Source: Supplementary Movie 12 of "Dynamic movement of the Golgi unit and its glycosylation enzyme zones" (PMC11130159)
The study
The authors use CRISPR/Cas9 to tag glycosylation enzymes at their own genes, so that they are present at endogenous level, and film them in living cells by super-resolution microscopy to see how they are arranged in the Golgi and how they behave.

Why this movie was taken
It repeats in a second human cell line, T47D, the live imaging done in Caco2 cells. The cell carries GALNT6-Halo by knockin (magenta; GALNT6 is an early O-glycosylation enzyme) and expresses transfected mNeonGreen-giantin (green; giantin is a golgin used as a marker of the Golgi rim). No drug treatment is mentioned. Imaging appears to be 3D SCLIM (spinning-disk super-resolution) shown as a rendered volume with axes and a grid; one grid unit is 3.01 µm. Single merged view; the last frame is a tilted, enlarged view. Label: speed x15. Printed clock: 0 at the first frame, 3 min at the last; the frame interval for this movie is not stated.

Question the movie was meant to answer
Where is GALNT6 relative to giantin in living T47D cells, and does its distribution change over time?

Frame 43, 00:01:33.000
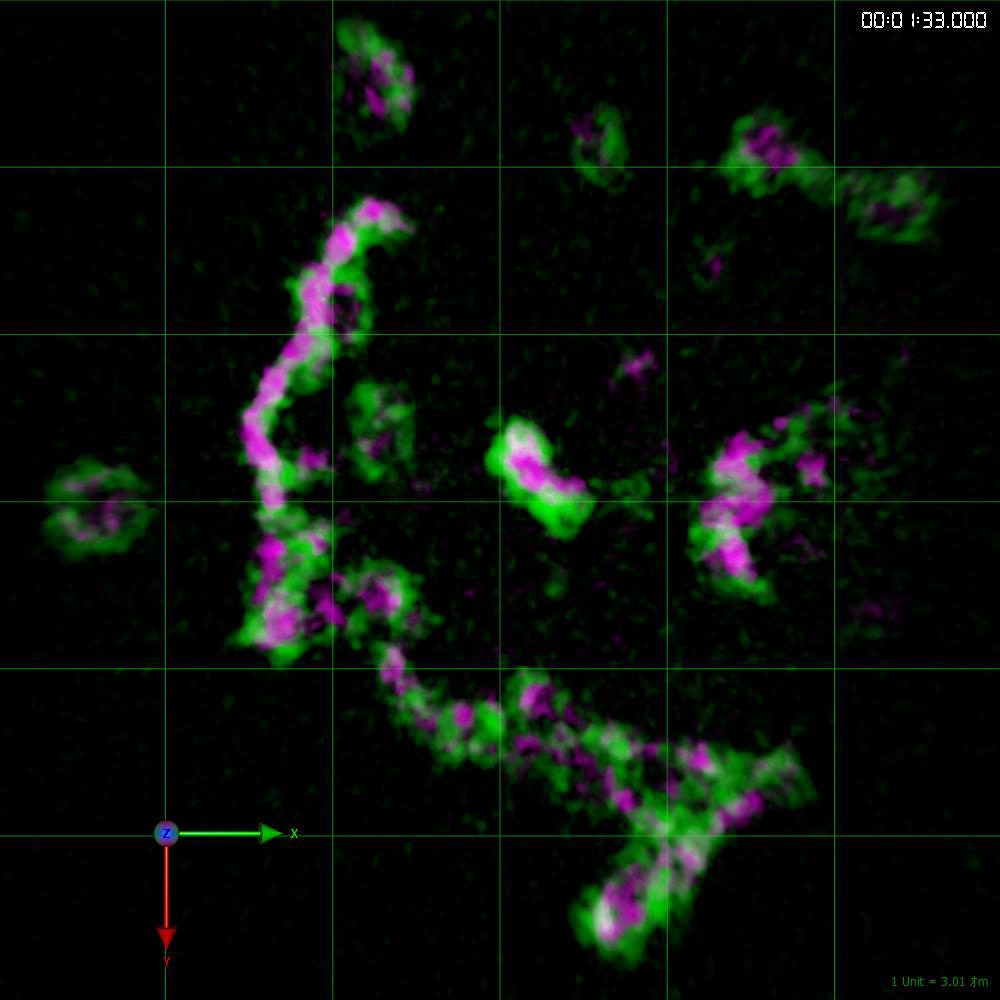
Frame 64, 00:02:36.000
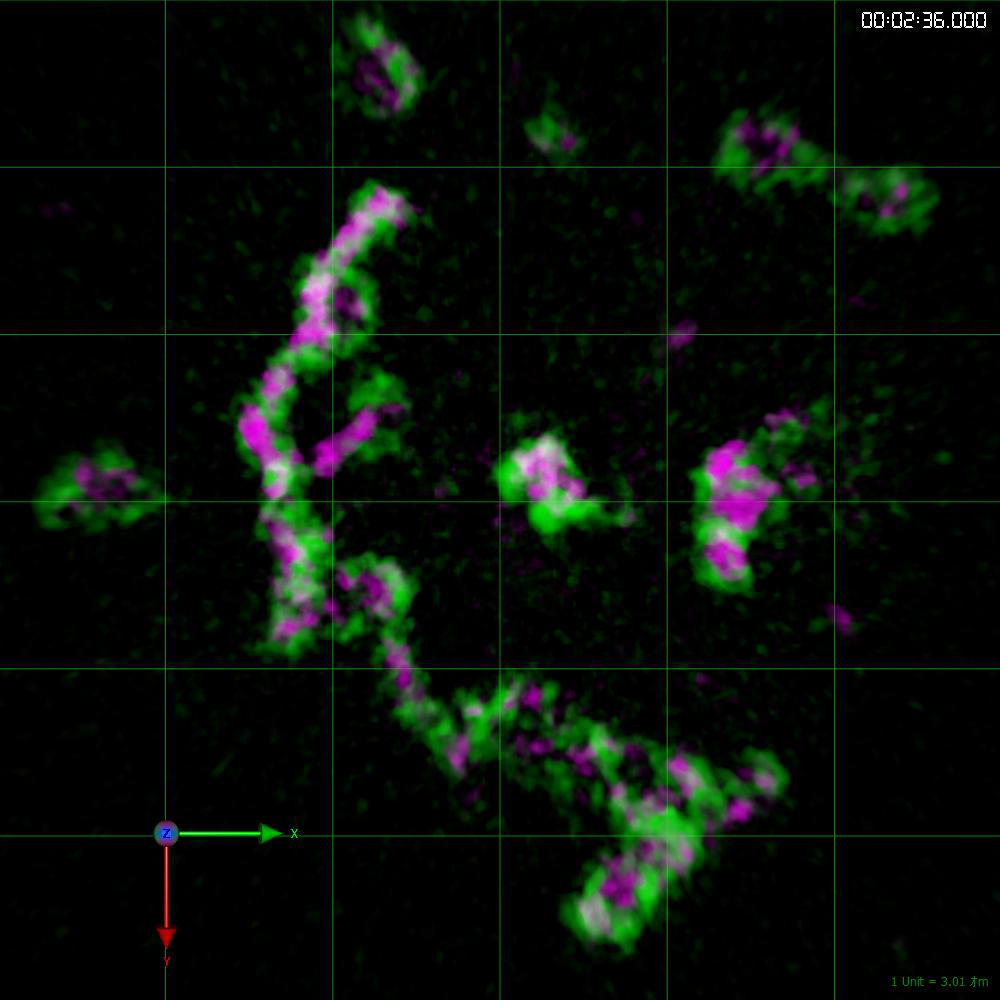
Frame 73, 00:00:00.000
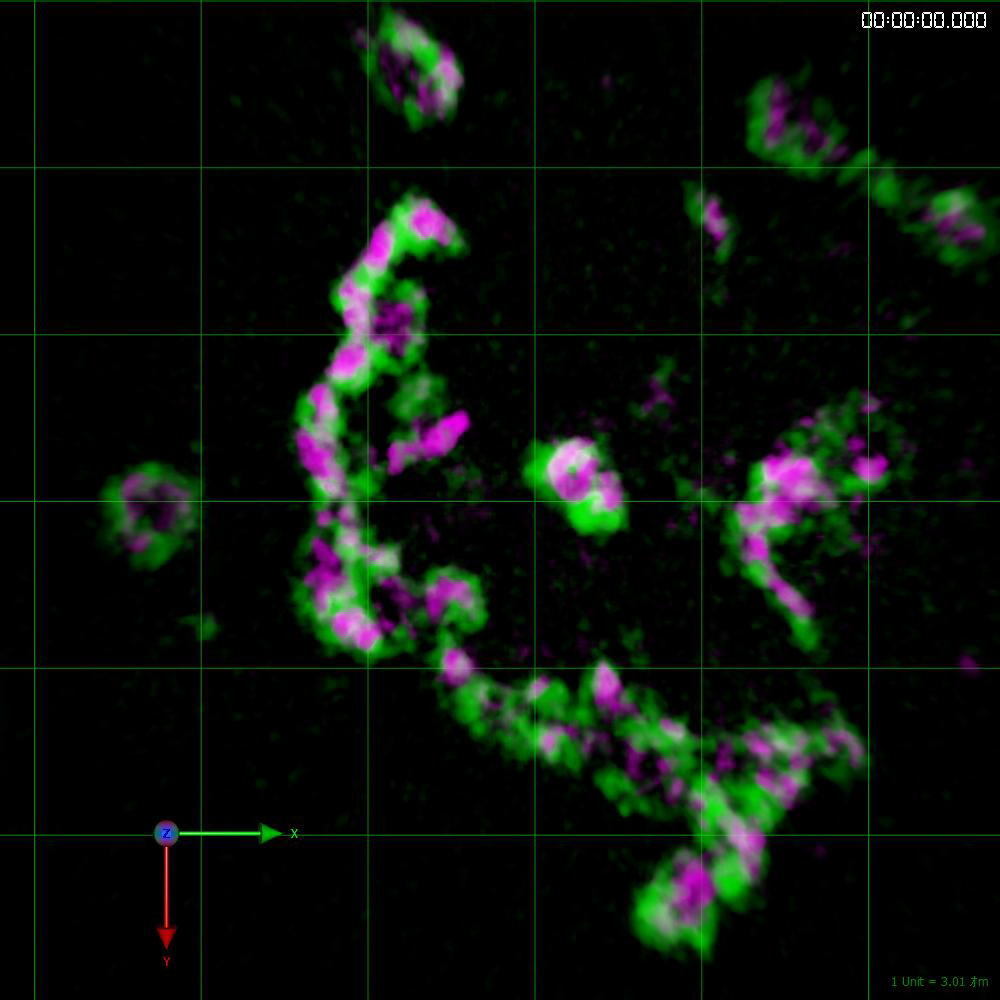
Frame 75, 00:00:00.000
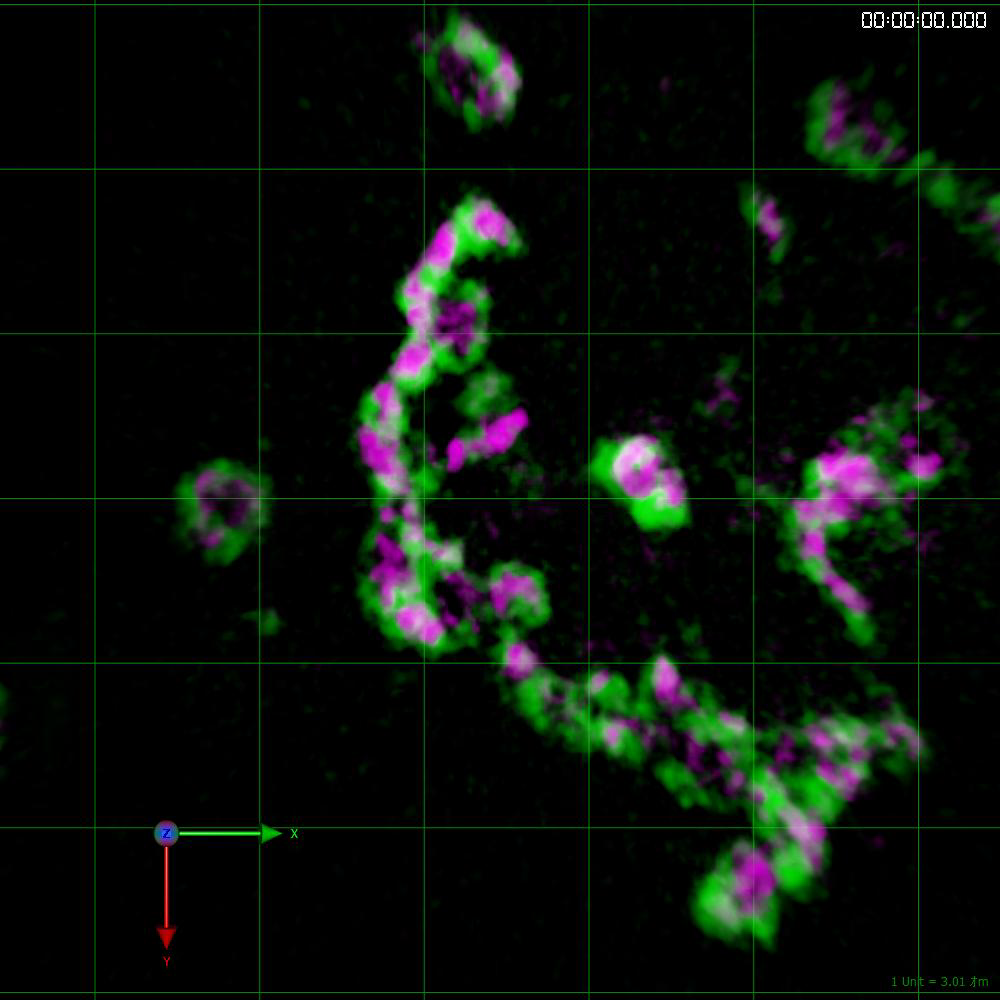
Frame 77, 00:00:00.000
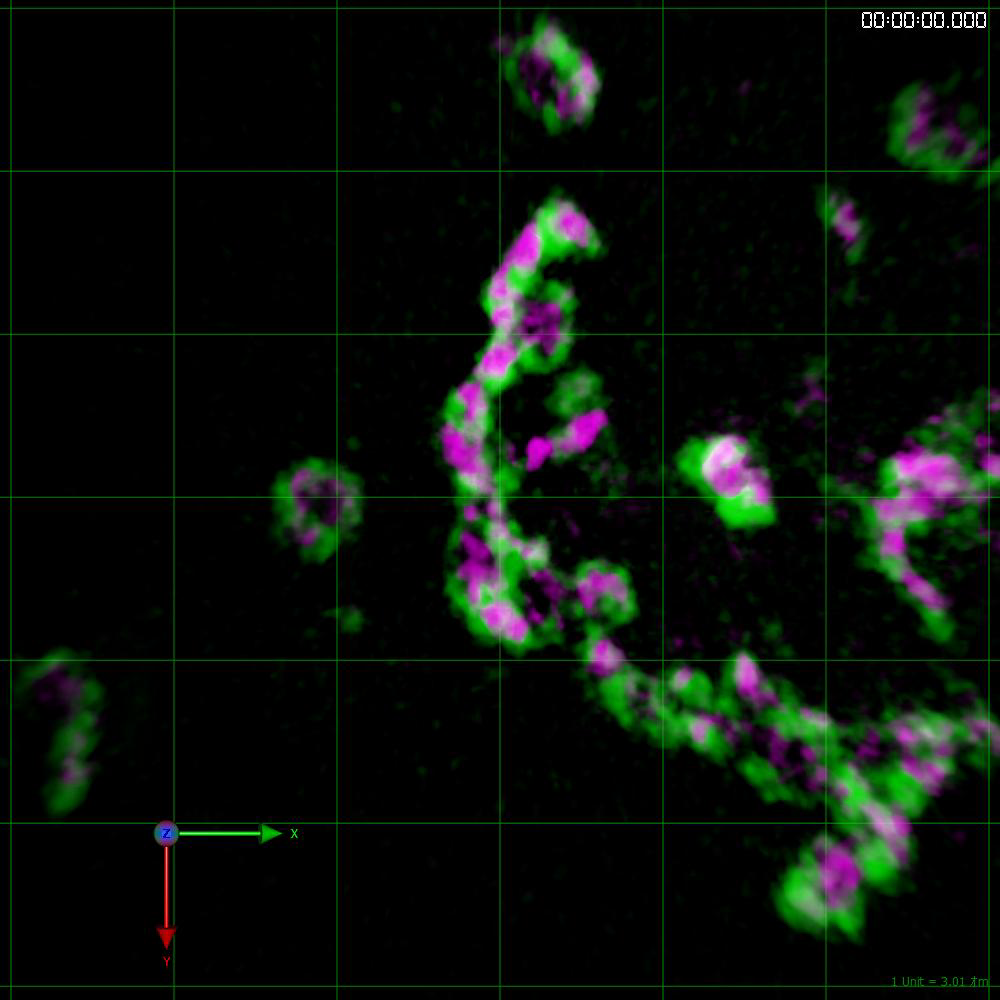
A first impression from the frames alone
A giantin-poor GALNT6 bridge repeatedly forms and breaks at apparently one ribbon site. Seen: thin GALNT6 links with little giantin span the gap at about 1:00, 1:27, 2:27 and 2:51. They meet the ribbon at nearly the same point each time, and a GALNT6 stub stays there between links. The neighbour keeps its giantin ring while its enzyme falls, partly returns and falls again. Established: Golgi elements can be joined by transient tubules. Inference: the ribbon may have a lasting docking or tubule-forming site, through which enzyme passes both ways while a rim golgin is held back. Repeated use of one site and reversal of direction would be more specific than random tubulation. Tilting of one thin cisterna remains a serious alternative.

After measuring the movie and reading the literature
Enzyme-rich strand links Golgi ribbon and neighbour
At one site in one filmed human cell, a thin strand carrying the sugar-adding enzyme GALNT6, with little of the rim protein giantin, appeared to join a Golgi ribbon to a nearby Golgi piece during two periods; whether the two were truly connected could not be tested.

The decisive tests could not be run: contact in z, membrane continuity and enzyme passage need the raw stacks, a membrane marker or photoactivation, and the tilted replay leaves this site out of view. The claim kept is narrow: one site in one T47D cell, two epochs, seen in projection.

The paper argues that each giantin-ringed unit keeps its own GALNT6: in Caco2, bleached units in clusters regain GALNT6 very slowly, whereas XYLT2 passes. A GALNT6 strand between two elements is thus worth checking.

The strand is real in the image. In frames 12-26 the neighbour holds a GALNT6 rod about 1.5 um long, clear of the ribbon. It then moves left, thins and meets the ribbon's inner face, is mostly broken around frames 40-52 with a stub left behind, and is linked again from 57 to the end. Connectivity rises from 0-8 to as much as 88, against at most 12 across empty space; giantin in the gap is at background in nearly all frames. In all, 26 of 61 time points are linked, in two epochs rather than four links, with two single-frame contacts.

Same-site contact is seen but weak evidence. The base stays within 0.18 um SD when linked, and as tight in frames 39-52 without a link, because the stub stays. A small giantin-edged bulge near the base is visible early, but its giantin is faint after frame 58. No docking machinery is needed.

Two-way passage is untested, and several measurements go against it. The GALNT6 centroid shifts about 1.4 um and partly returns, but one control ranges as far in y. Neighbour plus stub is not conserved and neighbour giantin dims together with its GALNT6; an isolated unit also dims, recovers and dims. The images are opacity renderings. A tilting edge-on cisterna remains a serious rival, though it fits poorly the frames where the strand bends and thins.

None of five other movies gives a clear repeat. In the Caco2 GALNT6 movie the connections are mainly golgin-84-positive, and NDST1 shows enzyme-only bars that favour the edge-on view.

The paper mentions this movie only as 'similar movements'. The nearest paper I opened shows giantin-deprived GALNT2 tubules, mainly after Src activation; tubules between stacks are established and giantin loss promotes lateral links. What is left as new is an apparent link by endogenous GALNT6 between two giantin-ringed elements, formed twice in one cell. It is a new case of a known kind; the docking-site reading is not supported beyond that.

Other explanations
1. One thin GALNT6-rich cisterna, edge-on, tilting or sliding, its end overlapping the ribbon in projection (about 35%). For: rod about 1.5 um long at frames 12-29 and 61-66; NDST1 bars look alike; sum not conserved and neighbour giantin falls as well. Against: strand thins, bends and breaks in frames 30-41 and 58-60.
2. Ordinary GALNT tubule or Golgi-to-ER carrier crossing the gap (about 10%). For: known in HeLa. Against: it lasts tens of seconds between the same two elements.
3. Display artefact (about 5% for the strand; much more likely for part of the intensity changes). For: non-linear rendering and strong fluctuation of isolated units. Against: empty control path at most 12.
4. Re-use of one place by chance or geometry rather than by a docking site: compatible with 1-3. Two independent contacts spread over about 2.5 um of facing ribbon fall within 0.19 um with probability near 0.15 (my arithmetic), and a stub that stays means they are not independent.

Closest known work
Nearest opened: PMC8727025 (by keyword). GALNT2-GFP tubules leave the Golgi in HeLa, mainly after Src activation; they are deprived of giantin and GALT. Same: a GALNT in giantin-deprived Golgi tubules, live. Left as new: endogenous GALNT6, unstimulated T47D, and an apparent link between two giantin-ringed elements in two epochs, n = 1 site.
PMC6732663 (opened): giantin depletion increases lateral links and raises the ManII-GFP diffusion rate 2.3-fold. Differs: knockdown, tomography, bulk FRAP.
PMC2732982 (opened): tubules join Golgi stacks and are lost on cPLA2-alpha knockdown. Differs: no live dynamics of a single GALNT link in the passages read.
PMC4213061 (abstract only): tubules containing resident enzymes at 15 C.
PMC9263219 (abstract only): ribbon as an equilibrium of tubule formation and cleavage.

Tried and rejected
Regional intensity as proof of transfer: rejected; an isolated unit also falls and partly returns, the neighbour-plus-stub sum drifts, and neighbour giantin falls in parallel. Global bleach correction: over-corrects the ribbon, which appears to rise. Four separate links: rejected; the main runs make two epochs at thresholds 15, 25 and 35. Tight base as evidence for a special site: rejected; it is as tight in the unlinked frames 39-52 because the stub stays. My earlier wording, that it is tight in unlinked frames generally, was wrong: in frames 12-27 it scatters over 60-174 px. A persistent giantin bulge as the anchor throughout: not supported after frame 58. Map of GALNT6-positive, giantin-negative pixels: dominated by unit interiors, does not single out bridges. Centroid test: only suggestive, since one control ranges 1.4 um in y.

